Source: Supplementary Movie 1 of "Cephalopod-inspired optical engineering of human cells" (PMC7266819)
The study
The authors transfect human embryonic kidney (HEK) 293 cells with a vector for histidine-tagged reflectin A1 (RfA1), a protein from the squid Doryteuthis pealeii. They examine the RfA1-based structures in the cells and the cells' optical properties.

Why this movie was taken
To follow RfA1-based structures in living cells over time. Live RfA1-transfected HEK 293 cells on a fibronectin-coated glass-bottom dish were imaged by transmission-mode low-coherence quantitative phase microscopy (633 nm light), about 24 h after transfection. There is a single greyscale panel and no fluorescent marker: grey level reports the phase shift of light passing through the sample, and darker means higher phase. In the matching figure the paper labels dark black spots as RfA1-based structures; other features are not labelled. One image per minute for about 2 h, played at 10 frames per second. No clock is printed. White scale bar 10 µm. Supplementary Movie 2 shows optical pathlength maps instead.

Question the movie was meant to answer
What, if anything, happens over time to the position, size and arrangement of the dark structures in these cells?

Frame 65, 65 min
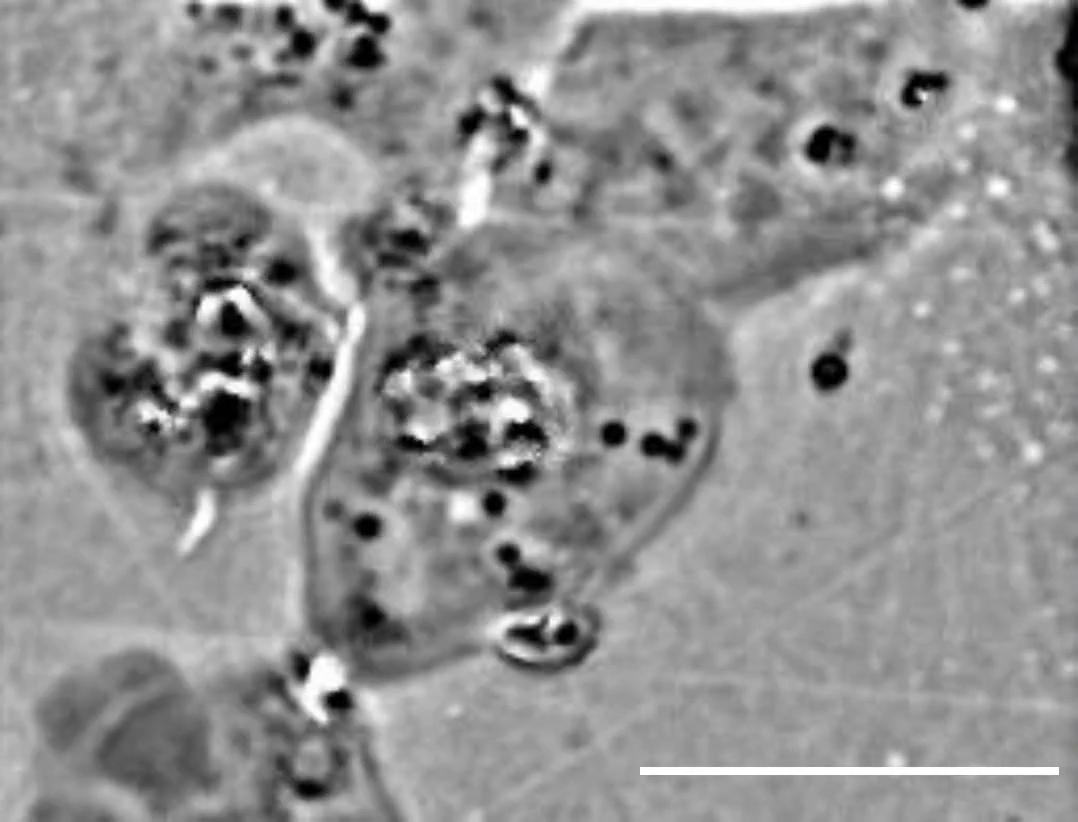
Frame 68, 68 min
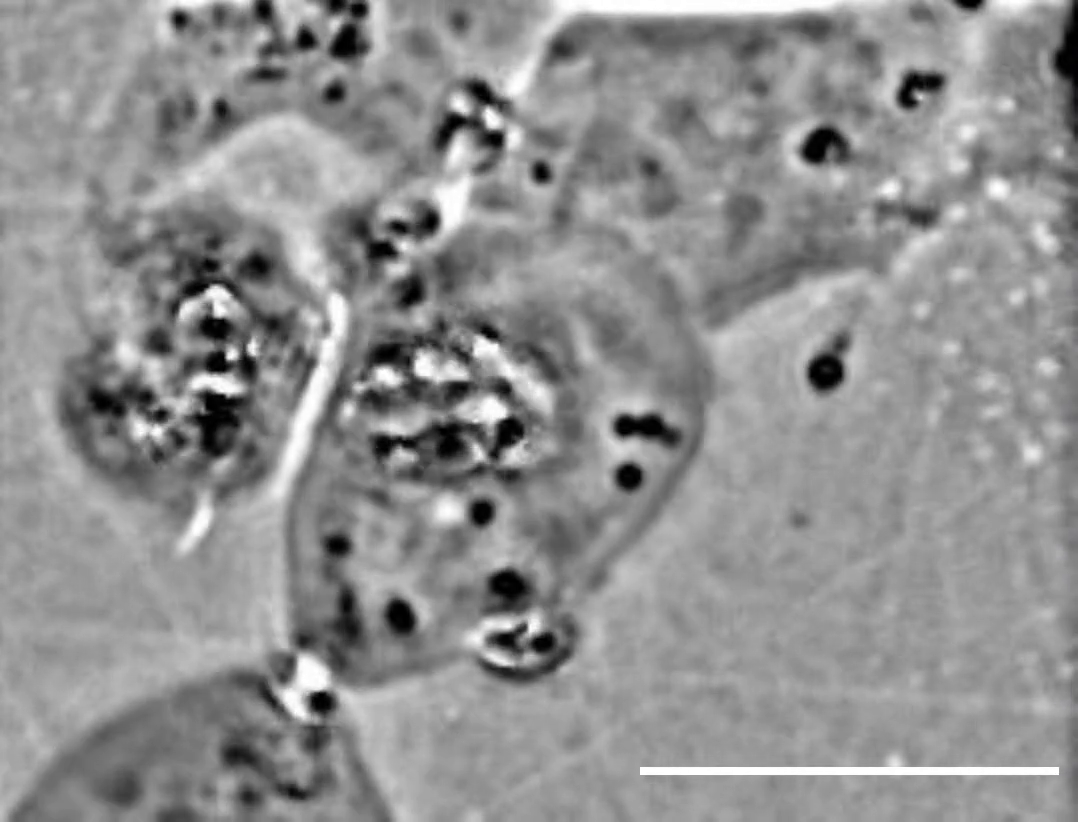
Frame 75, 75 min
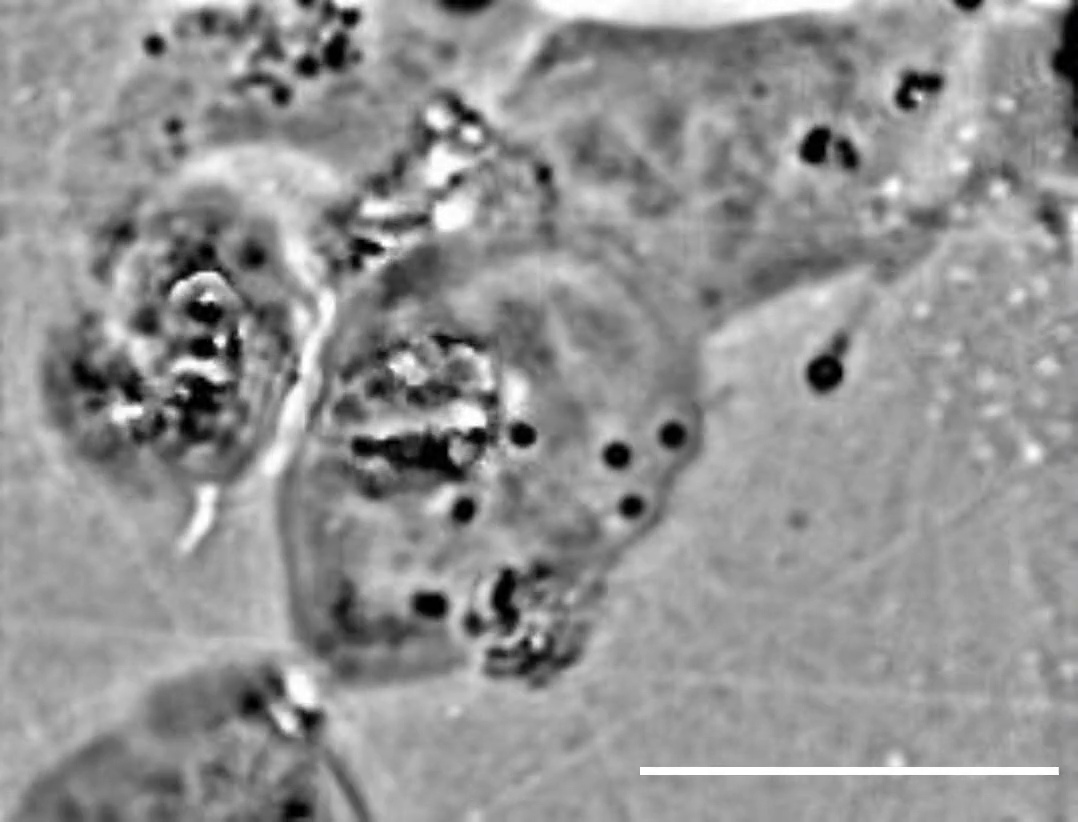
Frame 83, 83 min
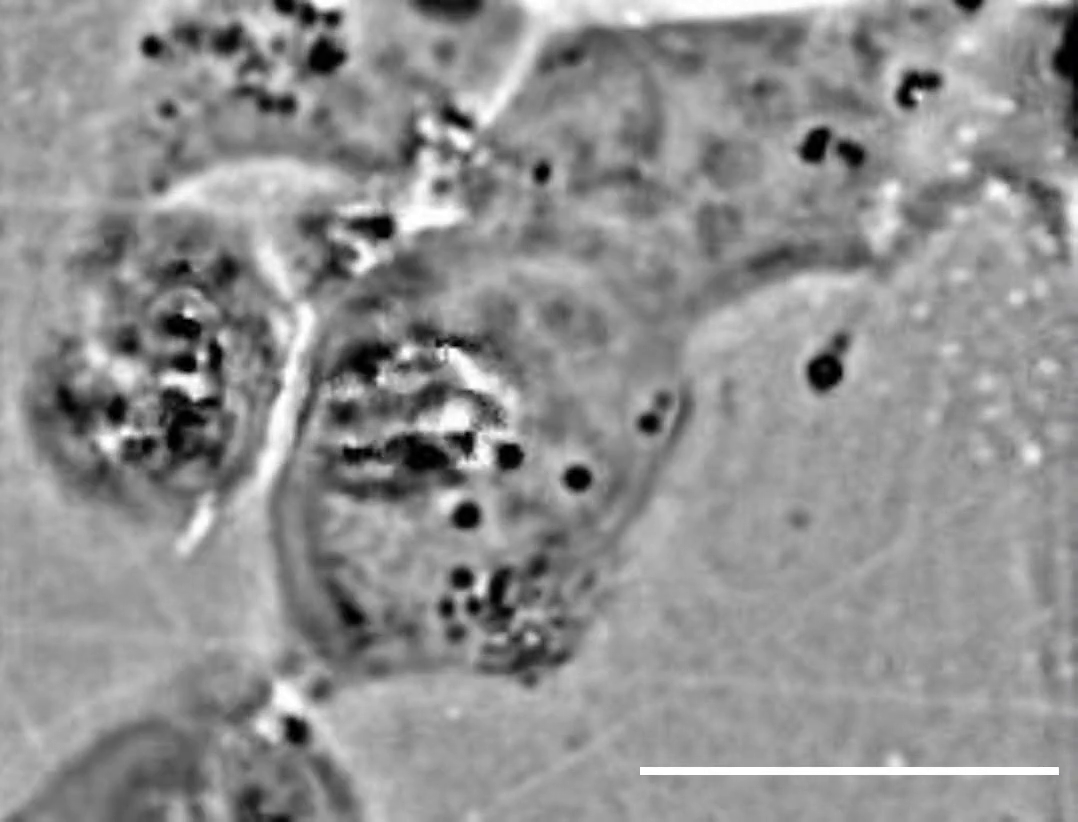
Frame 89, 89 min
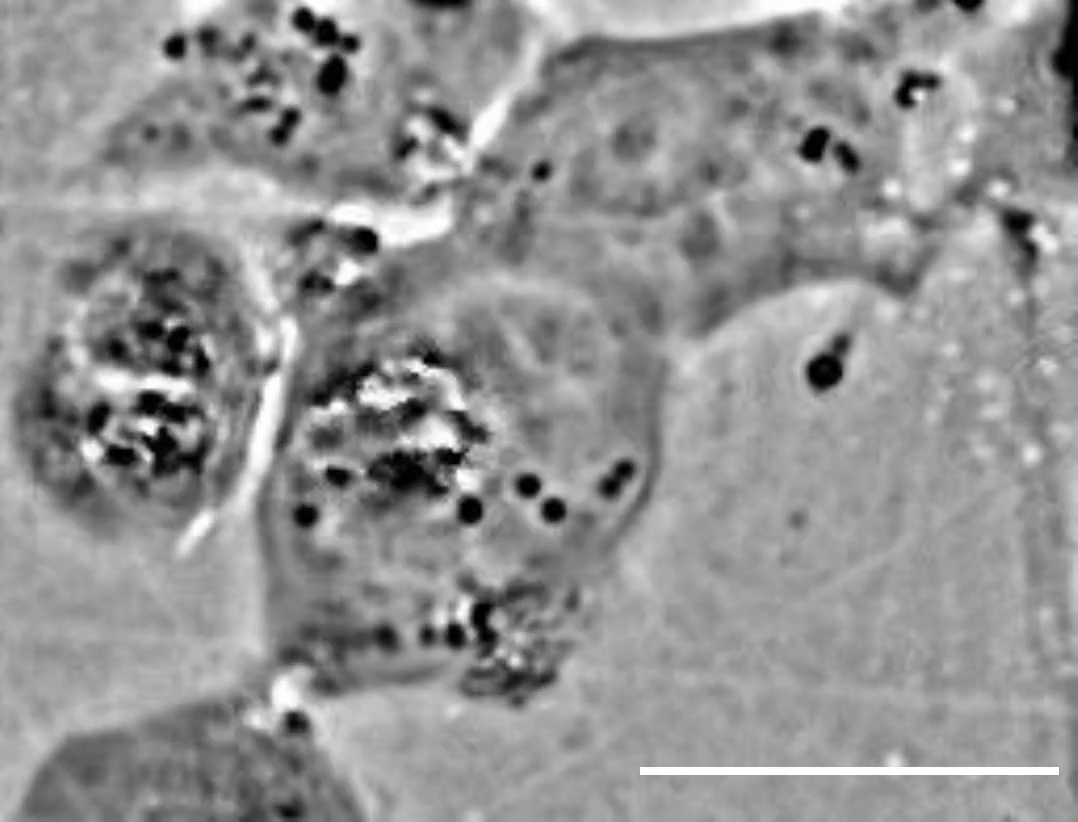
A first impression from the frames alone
A body pinned in place for 55 min while the cell around it moves. A small dark body is seen in nearly the same place in every sampled frame from 65 to 120 min, within roughly 0.1-0.2 µm by eye. Over that time nearby margins, the oval and other bodies move by micrometres. It is not distinct at this spot in the earliest frames; a body nearby is first resolved around 55-60 min. A free cytoplasmic organelle should jitter or drift with the cell, so it is probably fixed to the substrate or to a very stable adhesion or cytoskeletal site. It may have been delivered and then immobilised, or uncovered by a focus or thickness change. The notes do not follow this long arrest.

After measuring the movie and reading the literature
Tiny body stays fixed to dish under moving cell
One dot about 0.4 µm wide appears at the edge of a gap between two cells and then holds its place for about 47-55 minutes, shaking together with three other fixed dark bodies while the cells move past, which points to a fixed anchor on the dish.

What cannot be tested comes first: a projected phase image gives no depth and no marker, so whether this body is inside the cell, beneath it or on it, and whether it contains reflectin, stays open. The evidence is one body in one recording; Movie 2 is the same recording.

The arrest itself is real. From frame 65 to 119 the body varies by 0.045 and 0.035 µm, with no excursion beyond 0.14 µm. Under one linking rule its median step is 0.030 µm per frame, while 12 of 12 tracks in the neighbouring cell's periphery step 0.13-0.33 µm. Cytoplasm beside it moves 3.0-6.6 px between frames. The granular junction travels about 3.6 µm, and the gap edge goes, unevenly, from 0.29 to 2.68 µm away.

What is it fixed to? Its small shaking, once slow drift is removed, follows that of three other pinned dark bodies, including a bead lying off the cell (r = 0.76 and 0.52; none of 39 shifted comparisons reached this). It does not follow the background texture (r = 0.09 and -0.04). Relative to those bodies it wanders only 0.024 µm. The simplest inference is a shared mechanical frame, the dish. A measurement against this is that all four drift by about 0.1 µm relative to the glass texture, so either the texture is partly fixed in the optics or all four creep together.

Its arrival is partly visible. It is resolved from frame 51 at the very edge of the gap, then stays as gap and cluster withdraw. A strand runs down from it in frames 72-80. A faint spot, then a bridge, sat close by in about frames 19-38, so an anchor may be older than the dense body.

One break limits the claim: at frame 72 its darkness halves and recovers after elongation, while bead and debris do not change. Unbroken arrest is 47 min; 55 min needs one unchanged body.

It is not special. In its own outline 5 of 7 tracks, from three objects, are just as still, and the debris ends in a cell-free patch. That fits anchored deposits, but also a quiet cell, so docking inside the cell keeps about 35%.

The paper stresses moving structures; no arrest appears in the text read. Two bodies arrowed in Fig. 3c look like pinned ones. Vesicles left on substrates and overrun by other cells are known. What remains is one measured case and a caution against reading every dark spot as a moving reflectin structure.

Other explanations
1. Body inside the cell docked at a stable adhesion or cytoskeletal site: about 35%. For: its extra pathlength lies on thick cell; 3 objects in this outline are still, so a quiet outline is possible. Against: the debris ends in a cell-free patch, and local cytoplasm moves. A projection cannot decide.
2. Same speck or anchor present earlier and merely uncovered: about 20%. For: faint spot and bridge near the site in frames 19-38; dark pinned bodies shifted by -2 to -8 px in x and 0 to -3 in y between frames 13-25 and 56-70, against -8,-5 px for the site. Against: near blank in frames 39-48; traffic crosses the site in frames 1-13.
3. One exchange of bodies at frame 72: about 20%; the arrest would then be 47 min.
4. Camera, dust or display artefact: under 2%. Absent before frame 51, and its jitter does not follow the background texture.
5. Co-movement with the cell: about 3%; it shares jitter with an off-cell bead instead.
Rivals 2 and 3 can be true together with the best explanation.

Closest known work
Nearest opened: PMC9091308 (passages): breast cancer cells leave vesicle-rich trails on the substrate that follower cells step onto. Same: material left and later overrun. Differs: cell type, labels, no tracking of one overrun body at 0.03 µm in the passages read.
PMC9950420 (opened, passages): migrasomes, swellings on retraction fibres that can separate from the cell. Same: small body with strand near a withdrawing edge. Differs: tetraspanin marker; not inside another outline.
PMC11103717 (opened, passages): migrasome imaging on fibronectin-coated glass; method only.
PMC7266819 (opened): same movie, moving bodies and presumed release.
PMC12025881 (search abstract only): vesicles adhere directly to glass and quartz.
PMC2444019 (search abstract only): immobilised docked vesicles in chromaffin cells, the intracellular rival.
Left as new: one measured case in phase images of reflectin-transfected HEK 293 cells; no new mechanism.

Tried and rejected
Bright-puncta reference: target jitter correlated little with it (0.25, -0.01), and so did the bead's; replaced by sub-pixel comparison with other pinned dark bodies, which gave a clear result. My earlier statement that the body is as still as glass is narrowed: it is still relative to other pinned bodies, not to the texture. Earlier mobile-body tracks used a wider search window and could hop between bodies; replaced by one linking rule for all. Focus change at frame 72: rejected. Pathlength excess (5-32 nm) is approximate because colour match was poor. Simple-gradient cell margins were noisy.

